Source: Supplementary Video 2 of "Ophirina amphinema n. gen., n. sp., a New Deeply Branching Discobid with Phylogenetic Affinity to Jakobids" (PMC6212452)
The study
The authors isolate a tiny marine, heterotrophic, single-celled flagellate (strain JB) from a lagoon in the Solomon Islands. They describe it by light and electron microscopy, and use gene sequences and its mitochondrial genome to place it among eukaryotes.

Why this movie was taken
It is part of the basic light-microscopy description of living cells. Cultures contain two cell forms that differ in flagellar length; this movie is of the form with the longer flagella, and another movie covers the other form. Cells are about 4 µm long, with two flagella emerging from the anterior end and a feeding groove on the ventral side. The strain is unlabelled: no dye or fluorescent marker, and no treatment is mentioned. The paper says living cells were viewed with differential interference contrast (Nomarski) optics on an inverted microscope; the settings for this movie are not given separately. Single panel. No clock or scale bar is visible in the frames supplied; the frame interval and playback speed are not stated.

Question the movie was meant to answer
How does a living cell of this form behave and move, if at all?

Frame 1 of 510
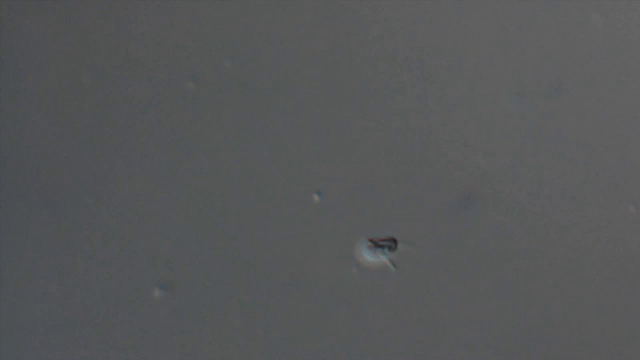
A single cell of the long-flagellate form of Ophirina lies in open medium with its motor apparatus extended, though one frame cannot tell whether it is swimming, feeding or resting. Contrast comes from refractive-index gradients in the unlabelled cell, which at about 4 µm leaves little internal detail. The rounded body carries a short, straight process at an angle and a strongly contrasted loop along one side. A very faint thread continues beyond the loop. The process and thread are probably the two flagella, which would put the anterior at that end. The loop could be a curved flagellum or the rim of the ventral groove, and motion should help decide.

In other eukaryotes, dynein motors slide the axonemal microtubule doublets to bend a flagellum. In jakobids and similar groove-bearing flagellates, the posterior flagellum beats within the groove and draws water through it, so suspended bacteria can be captured and engulfed. Beating can therefore serve propulsion, feeding or both. The few small particles scattered far from the cell may be bacteria or debris, and none is visibly being captured.

With no treatment applied, the movie asks what this form does on its own: whether it travels or stays put, and which flagellum drives it.

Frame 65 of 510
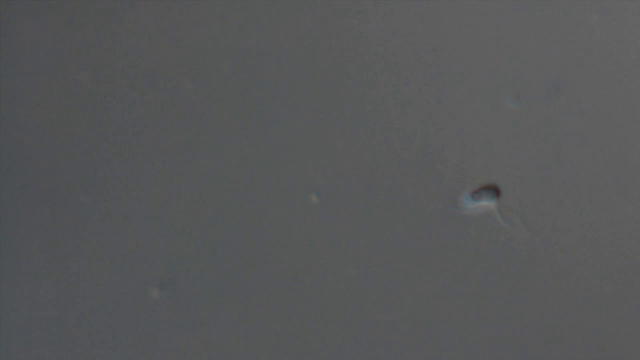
The cell is swimming freely: it ends about three body lengths from its start after covering six to seven along a jittery path, while nearby particles kept their lateral positions, so flow or stage drift cannot explain the displacement. It makes little initial progress, detours, runs fast for about two body lengths, nearly stops, then sets off again for about two more. The body turns repeatedly, and it blurs when the particles are sharp, so it lies at a different depth from them; focus shifts hide whether it also changed depth.

Flagellar bending by dynein probably supplies the thrust, and with almost no inertia at this size, uneven beating would quickly alter speed and heading. The visible processes take a new position and curvature in nearly every distinct image, so they probably beat too fast for this recording to resolve a waveform. After the fast stretch a thread lay opposite the direction of travel, so it may be a trailing posterior flagellum. That weakens my earlier use of the process and thread to identify the anterior. The loop also changed shape within the first few images, so it may include a flagellum lying along the body as well as the body edge. No prey capture is visible.

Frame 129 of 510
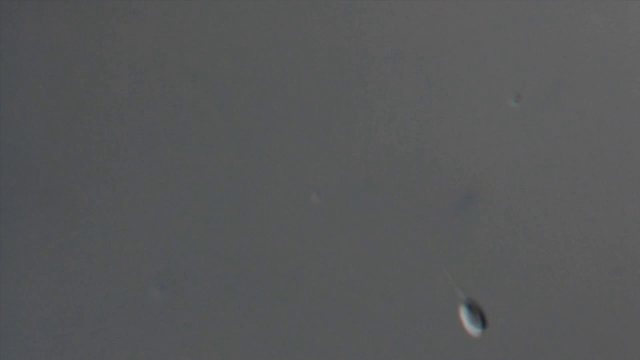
The cell keeps swimming and reorients sharply: it travels about two body lengths one way, turns through roughly a right angle or more, then covers about three along the new heading before coming almost to a standstill. Its body axis swings round with the path, so it is steering rather than drifting, while nearby particles hold their positions. At the end it lurches just over half a body length sideways within a single step of the recording, its axis almost unchanged, so thrust can act nearly broadside and the halt was not a loss of motility.

In most views during sustained travel, a thread, and sometimes two side by side, extends from the end opposite the heading, strengthening the case for trailing flagella. At the turn, however, a thread arises from the leading end and angles back. One flagellum is therefore probably inserted at the front while the other runs past the rear, although rear insertion of the trailing one remains possible. A lengthwise line on the body may be the ventral groove, but no flagellum can be followed through it. A change in beat shape or strength could turn the cell, though no waveform is resolved.

The body now looks elongated, so my earlier "rounded" description probably reflected viewing angle or focus. No feeding is visible.

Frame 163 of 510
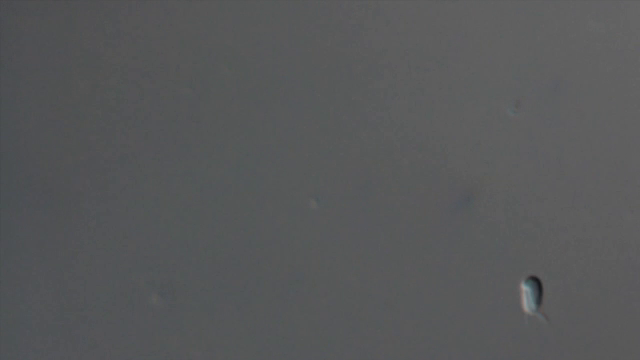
The cell makes a wide turn, almost a U-turn, while swimming. It advances a little over one body length, nearly stalls, moves on, then slows again, and finally leaves along a heading nearly reversed from its starting one. The body axis turns through roughly 160° with the same net sense, but in two swings: a sharp one of about a right angle while the cell advances, and a second as it slows and moves off. Between them the axis holds nearly steady, so the cell steers in bouts rather than being tumbled at random. Particles shift only slightly, and opposite to the cell's last movement, so drift does not explain it.

Just before the first swing two processes are visible at once, well apart. A long thread trails from the rear, while a short one first hugs the flank and then juts almost at right angles from near the leading end. This favours two flagella and makes the leading end the likely anterior. An off-axis anterior flagellum could supply the turning torque, though the beat is unresolved.

Later, two fine processes diverge from the rear, perhaps both flagella swept back. A lengthwise line, probably the groove margin or a flagellum lying in it, runs toward them. That would suit a posterior flagellum trailing behind an anterior-first swimmer, but its rear insertion remains possible. No prey capture is visible.

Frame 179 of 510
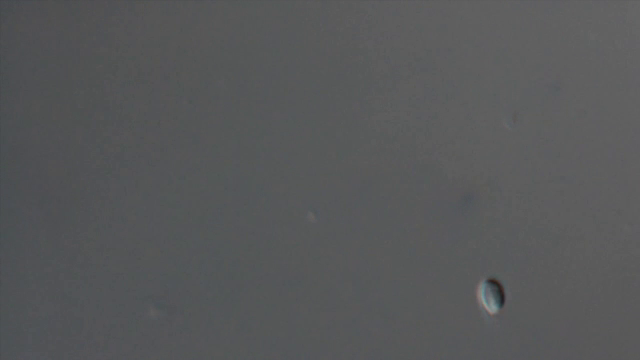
The cell has stopped its directed run: it barely moves for about half the interval, then shifts roughly one body length almost broadside to its long axis, fastest midway through that shift, and pauses again. It therefore did not keep to the new heading I described after its U-turn. The slow particle drift is roughly at right angles to the shift and cannot account for it.

While nearly stationary, the cell keeps changing orientation. The lengthwise line appears first on one side, then as a curved ridge along the other, and finally nearer the midline, while the axis rocks back and forth. This suggests rolling about the long axis with wobble, though a moving flagellum could mimic part of it. The flagella are probably still beating, but with thrust poorly aligned with the body.

A thread reappears at the same end, now oblique or roughly perpendicular to travel, so it is not simply trailing. That supports attachment or emergence there, but still does not identify which flagellum it is. No prey capture is visible.

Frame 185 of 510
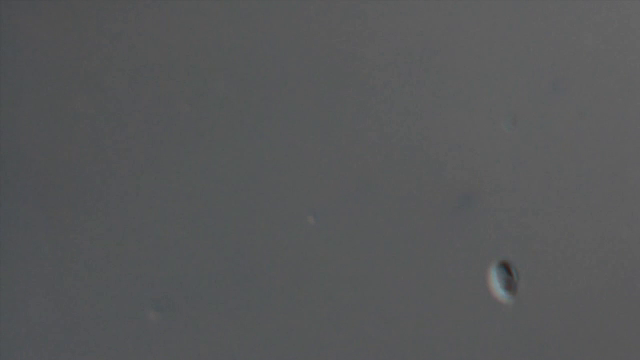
The cell creeps obliquely forward by about half a body length, then nearly stops, while it seems to roll enough to show its ventral side. Its path lies at roughly 45° to its long axis, so thrust and body are still not aligned. Nearby particles hold almost still or shift slightly the other way, so the advance is its own.

Midway, a fine line starts near the leading end, runs the length of the body and appears continuous with a thread extending behind it. This is the clearest sign yet that the posterior flagellum inserts near the front, lies along the groove and trails past the rear, which makes the rear insertion I left open less likely. Superposition of a groove rim and a separate thread remains possible.

The line then gives way to a dark hollow with a curved edge near the front, probably the groove seen obliquely or the flagellum bowed outward. Neighbouring frames are nearly identical in pairs, so beat rate cannot be judged. In jakobids such a beat drives feeding currents, but no prey is seen entering the groove.

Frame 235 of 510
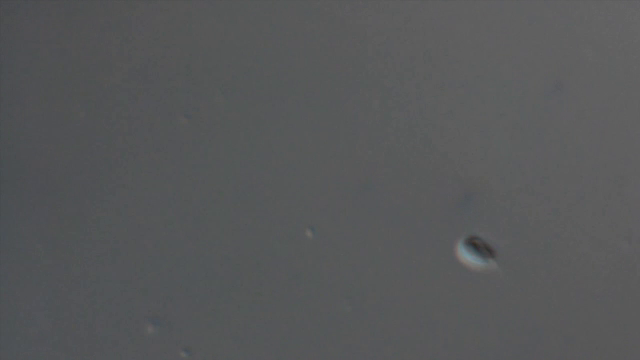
The cell makes most of a full turn on the spot, then a short run. It shifts about half a body length sideways, then stays within about a quarter of a body length while its long axis turns through roughly 300° in one sense, in steps small enough to follow without ambiguity. A thread seen intermittently at the rear swings round with it, and the same end leads before and after, so this is sustained turning rather than rocking or random tumbling. It finally moves nearly one body length, against the slow particle drift, so that run is self-propelled.

Just before the turning, two processes are visible at once. One trails from the rear; the other first sticks out nearly at right angles there, then crosses the body obliquely from near the front and juts past the opposite flank. This is strong support for two flagella, the second probably the anterior one. Its off-axis beating could supply torque with little forward thrust. In other groove-bearing flagellates, the colponemids, cells change direction when the posterior flagellum slows or pauses while the anterior one keeps beating (PMC13128348), but no beat is resolved here. As the run begins, two threads trail from the rear, then only a short one shows.

The body looks narrow while turning and broad again afterward, with a dark, ridged hollow, probably the ventral groove rolled back into view, though focus also varies. No prey capture is visible.

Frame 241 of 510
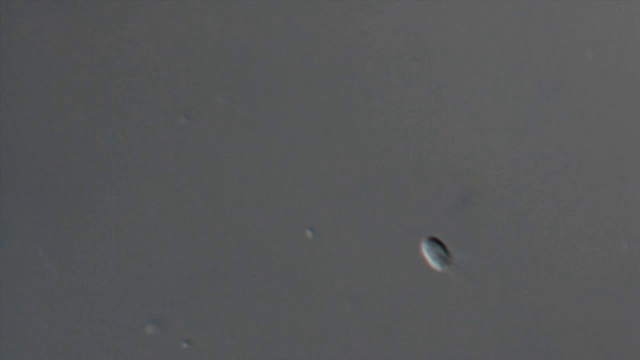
The cell slows while reorienting, then resumes swimming, covering about one body length in all, with more than half of that in a late burst. The nearest particle scarcely moves, so the cell is propelling itself. The body axis first swings sharply, then settles after a smaller swing back. The final run is oblique to that axis, so thrust is again not fully aligned with the body.

Two fine processes now diverge from the rear: a longer one roughly in line with the body and a shorter one angled to the side. This repeats the earlier forked view and favours two flagella, although one beating flagellum recorded at two positions remains possible. Unequal pushes from two diverging flagella could explain the oblique path, but no beat is resolved.

The broad, ridged hollow gives way to a narrower body with a notch-like opening near the rear, probably the groove margin after a partial roll, though sharper focus also contributes. Both processes emerge near that notch, but their true insertion remains hidden. No prey capture is visible.

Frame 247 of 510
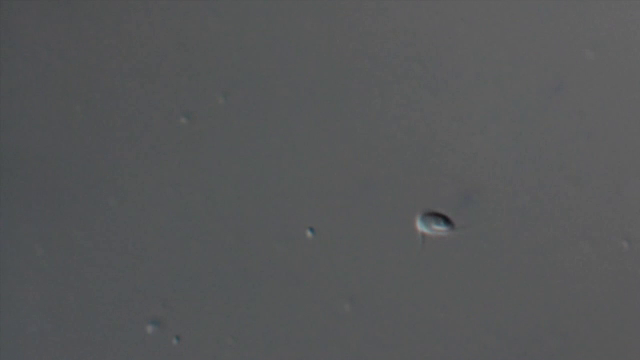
The cell turns steadily in one sense while travelling almost one body length. It first moves roughly along its axis, then increasingly sideways, so by the end it is slipping nearly broadside while the nearest particle holds its place. Thrust is therefore no longer aligned with the body.

The flagellar layout is now clearer. Early on, a fine line bows slightly away from one side of the body and continues into the thread trailing from the rear, as expected for a posterior flagellum leaving the groove. After the turn, a separate short process, roughly half a body length, projects almost at right angles from the opposite, formerly leading end, while a faint line still runs along the body toward the rear. This is probably the anterior flagellum, so my rear fork is weaker evidence for two flagella emerging there; one may have been swept back. A sideways anterior flagellum could help turn the cell, but no stroke is resolved. No prey capture is visible.

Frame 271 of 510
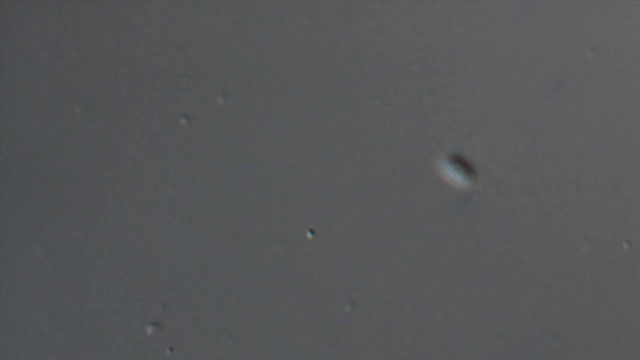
The cell keeps swimming but meanders, going about three body lengths at a fairly even pace for only about half that net gain. It veers to one side, doubles back, then curves round the opposite way, while the nearest particle barely moves. By the end it blurs as that particle sharpens, so its depth relative to the focal plane has changed, though refocusing could do the same.

The flagella also change their relation to the body. A thread first trails behind; then, while the cell slips backward and sideways, a long one of about a body length projects obliquely from the end that had been leading. As the cell doubles back, two processes converge at that same end. The axis turns only gradually through this stretch, so the rear did not swing round unseen: this is the front end, with both flagella apparently inserted there, as anterior insertion predicts. A thread later sweeps round to the body's opposite side while the axis is similar, and as the cell curves away the same end leads again with a faint thread behind. Such shifting asymmetry probably redirects the thrust. No prey capture is visible.

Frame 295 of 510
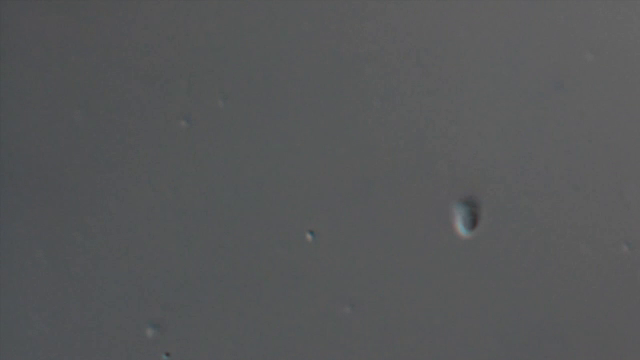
The cell is swimming in three dimensions, alternating bursts with near-pauses: it swings its axis through nearly a right angle with little travel, slips obliquely by over half a body length, pauses, shifts sideways almost one length, then, after another lull, bursts about one length obliquely. It covers roughly three lengths for little more than one of net gain. The nearest particle stays sharp while the cell comes into focus and blurs again, so much of that change is true movement in depth, not refocusing as I earlier allowed. Later particles soften as the cell sharpens, so the final focus change is ambiguous.

At sharpest focus a thread about a body length long extends from one end. Shortly after, with the axis little changed, a fine process juts sideways from the opposite end, which is the front if the axis is followed through from the previous stretch. This repeats the earlier opposite-end layout and fits a trailing posterior flagellum with an anterior one held aside. A sideways anterior stroke could deflect the cell, but no waveform or prey capture is visible.

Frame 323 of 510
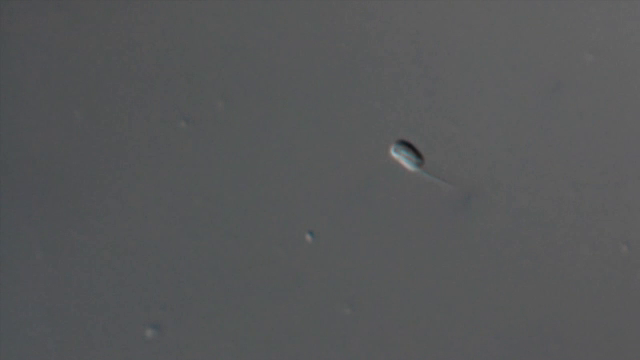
The cell reorients at slow-to-moderate speed, then swims off in its fastest stretch of the interval, covering about three body lengths for a little over two of net gain. It first creeps one way while its axis swings from upright to nearly crosswise, then reverses part of that heading, climbing with its axis turning back toward upright. It finally moves nearly one length roughly along its own axis. The nearest particle holds its place and focus, so the cell's sharpening probably reflects a return toward the focal plane.

During the crosswise phase, faint processes project from the body's flank, suggesting a flagellum swung aside, which could supply turning torque. Later a fine line bows off one side and passes the rear, repeating the earlier groove-exit view. In the final run a straight thread, about a body length long, trails opposite the heading and meets lengthwise ridges on the body, strengthening the case for anterior-first swimming with a trailing posterior flagellum. The anterior flagellum is not visible then, so which one drives the run remains open. No prey capture is visible.

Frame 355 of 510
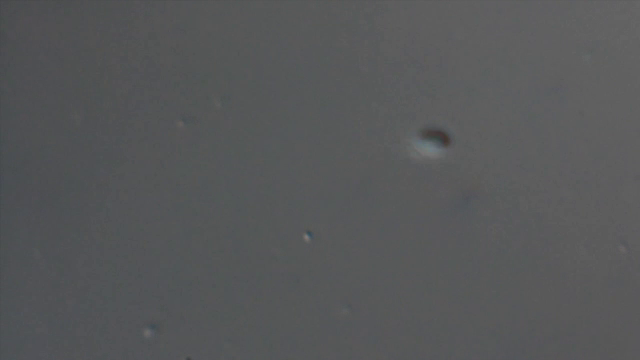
The cell ends its run and pivots almost in place, then leaves on a very different heading. Its leading end can be followed turning steadily in one sense through roughly 130–140°, while the body drifts only slightly in mid-turn. It then bursts about half a body length roughly along its new axis. Because the same end led before and leads after the turn, this supports anterior-first swimming with active steering.

Early in the turn, the single trailing thread gives way to fine processes splayed from the rear; faint ones then project from the flank on the outside of the turn. Off-axis beating there could supply torque while contributing little forward thrust, but the processes are too faint to assign to either flagellum.

A notch opens near the rear in mid-turn, then lengthwise ridges reappear, probably the groove rolling through view. The cell finally blurs while the nearest particle stays sharp, so it has probably left the focal plane. No prey capture is visible.

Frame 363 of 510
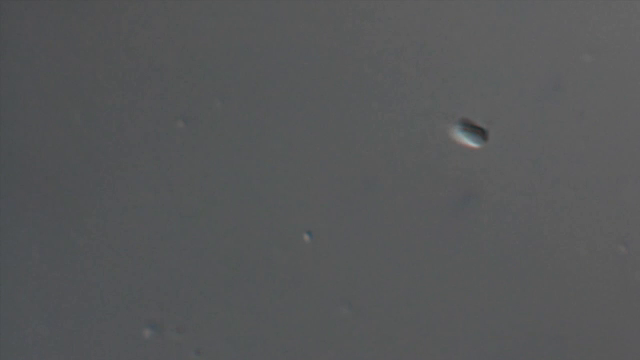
The cell swims back into the focal plane along a smooth arc: it sharpens while the nearest particle stays equally crisp, supporting my reading that it had left that plane rather than been defocused. It covers about one and a half body lengths for roughly one of net gain, fastest at the start. Its heading bends through about a right angle, while the body axis turns less, so part of the motion is sideways slip and thrust is again not fully aligned with the body. Two apparent pauses are near-identical frames and may be recording repeats.

Mid-arc, a thread about a body length long trails from the rear, then fades as the turn continues. This again fits anterior-first swimming with a trailing posterior flagellum, which has perhaps swung out of focus or begun beating too widely to show. The broad body then gives way to a narrower profile with parallel lengthwise ridges, probably the groove margins turned into view by rolling. No stroke or prey capture is resolved.

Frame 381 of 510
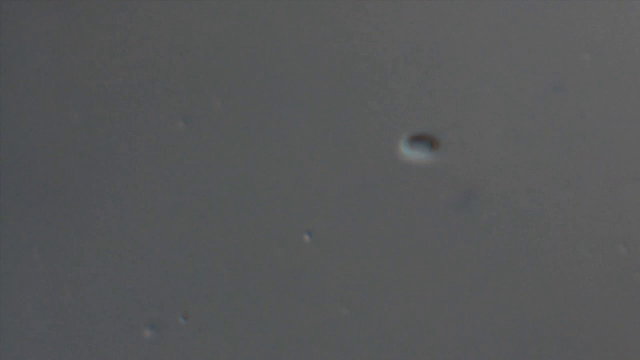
The cell makes another active turn in place of a straight run, then leaves on the new heading. It covers about one and a half body lengths along a smooth curve without a full stop, slowing only briefly in mid-turn, while its axis swings in one sense through roughly 140°. It ends travelling close to its long axis. The nearest particle holds its position and stays sharp, so the cell's final blur probably marks another departure from the focal plane.

During the turn, a fine process projects almost at right angles from the flank, nearer the leading end, then curves back along the outside of the turn. This repeats the outside-flank processes of the earlier pivot and suggests an off-axis flagellum supplying torque. Late in the turn, this curved process and a straighter one from the rear are visible together at well-separated sites. As the turn ends, two straight threads, each about a body length or more, trail side by side from the rear. That strongly favours two flagella over one beating flagellum, with the anterior one swept back alongside the posterior one, as it is in some other groove-bearing swimmers (PMC13128348). The flank process is probably the anterior flagellum on its way back, although a posterior one bowing out of the groove could look similar. One long thread remains visible as the cell blurs. No prey capture is visible.

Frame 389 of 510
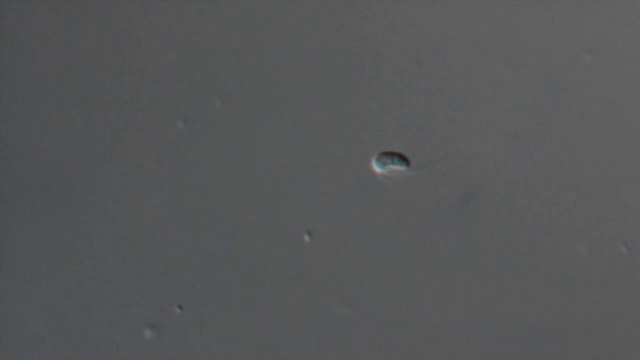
The cell swims back into the focal plane on a shallow curved course, leading with the same end. It sharpens while the nearest particle stays equally crisp, which supports my reading that it had just left that plane. It covers a little under one body length, fastest early on and then slowing; the apparent pauses are near-identical frames. Its axis tilts slightly one way and then back as the heading bends, so this is mild steering rather than a pivot.

Once in focus, the body shows a bright margin along one flank, with a fine line bowing slightly off it toward the front. A gently curved thread about a body length long leaves the rear of that same flank. This is probably the ventral groove seen in profile, with the posterior flagellum running along it and trailing behind. Because the thread appears only as the cell sharpens, its earlier disappearances need not mean that the beat changed. The anterior flagellum is not distinguishable, and no prey capture is visible.

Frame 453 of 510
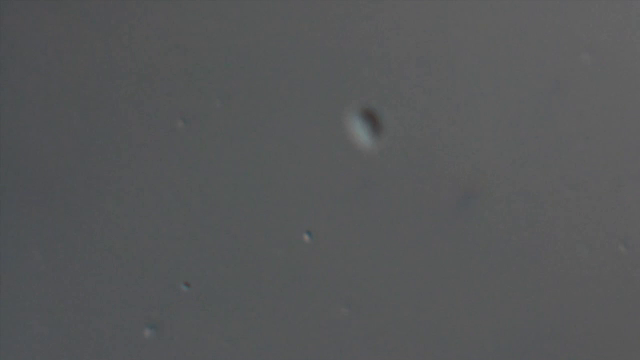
The cell swims a looping course through three dimensions, covering about eight body lengths for only about one of net gain. It runs obliquely, with one lurch of about 0.7 body length within a single step of the recording, curves sharply, then nearly reverses on one of its fastest legs before slowing and doubling back again. The nearest particle stays put and sharp while the cell repeatedly blurs and sharpens, so it is crossing the focal plane rather than being refocused. Such a path keeps the cell searching much the same volume, though no cue is visible.

At the first return to focus, the body looks shortened and notched, probably because it is tilted along the optical axis. A thread projects obliquely from its flank, where off-axis beating could supply turning torque. After the reversal, a straight thread trails opposite the heading and the body shows lengthwise ridges, again supporting a posterior flagellum leaving the groove at the rear.

One distant particle shifts independently by about half a body length, perhaps a bacterium or debris in Brownian motion. No prey capture is visible.

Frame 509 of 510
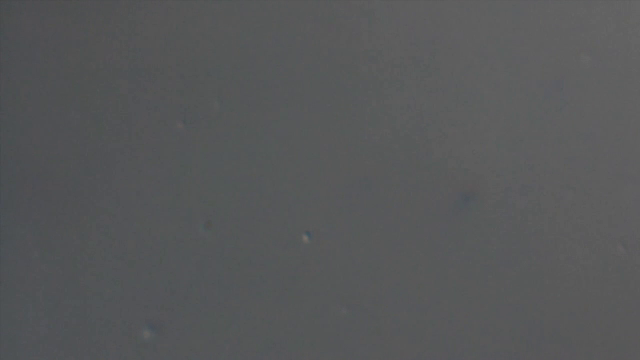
The cell swims out of view along a curving course, covering about five body lengths for about three of net gain before it leaves the recorded area. Its axis swings toward crosswise, then back through upright to the opposite tilt. The path veers to one side and then bends back, so the cell is still steering. It also sharpens while the nearest particle stays crisp, so it is returning to the focal plane. An elongated, dark-rimmed profile is probably the groove. On the last visible stretch a straight thread about a body length long trails behind, again fitting anterior-first swimming with a trailing posterior flagellum.

A small particle also moves more than a body length in broadly the same direction, perhaps a motile bacterium or debris carried by flow. The stationary particle may be stuck to the glass, so it was a weaker control for flow than I assumed, though flow alone would not explain the cell's turns.

The cell's halts in this movie were all brief, and it kept turning during the longest of them. No attachment or prey capture was visible.

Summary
Ophirina's long-flagellate cell swims by beating flagella from a grooved body. Dynein-driven bending is known from other eukaryotes, but no stroke was resolved here: the flagella change position in nearly every distinct image, and each image is stored twice. With almost no inertia at this size, any change in beating quickly alters speed and heading. No time scale was given, so times are frame numbers. The motion is jittery: the cell covered nearly fifty body lengths to end about six away, and its heading was typically lost within about ten frames. It swam unevenly at first, halted briefly, then lurched sideways (1–129), made a near U-turn in two swings (by 163), then slowed and apparently rolled (163–185), showing what is probably its ventral groove. It turned about 300° almost on the spot (198–232), then meandered in bursts and pauses, crossing the focal plane (247–323). It pivoted (323–355) and turned sharply again (363–381), looped with little net gain (389–453) and left the recorded area just before 509. A thread about a body length long often trailed behind, probably the posterior flagellum leaving the groove. Sometimes two threads trailed together (231–233, 376), so the anterior flagellum is probably often swept back too.

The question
The movie answers this in part. It clearly shows that this form swims freely and jitterily, in short runs broken by pauses, sideways slips and sharp turns, and that it moves in depth. The runs in frames 1–129, the turns with the same end leading before and after (198–232, 323–355), and the loop and exit in 389–509 show this best. The two nearest particles shifted together and only slowly, so stage drift probably moved them, and it cannot explain the cell's path. In the companion movie, two suspension-type cells each stayed within about one and a half body lengths throughout, so travel is not common to both recordings. The movie does not show beat pattern, absolute speed or which flagellum drives swimming. No attachment or prey capture was visible. One cell cannot show what is typical of this form.

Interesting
First, side-projecting processes appeared around several turns (130–132, 190–197, 244–247, 365–375), so an off-axis flagellum, probably the anterior one, may steer. At 130–132, 196 and 246 one process juts from near the front while another trails, so two flagella are well supported; their role in turning is held with low to moderate confidence. In the colponemids, other groove-bearing flagellates, turns occur when the posterior flagellum slows or pauses while the anterior keeps beating (PMC13128348). High-speed imaging could relate each flagellum's beat to turning rate.

Second, the cell looped through a small volume (389–453), about eight body lengths of path for one of net gain. This could be local searching for bacteria, or turning with no cue at all. The looping is well supported, its function a guess. Three-dimensional tracking of many cells with and without bacterial patches would test it.

Third, the groove-like hollow and ridges came and went (179–185, 355–363), suggesting the body rolls about its long axis and perhaps couples swimming to water flow through the groove. Confidence in rolling is moderate, in the flow link low. Multiplane imaging with tracer beads could follow roll and groove flow together.

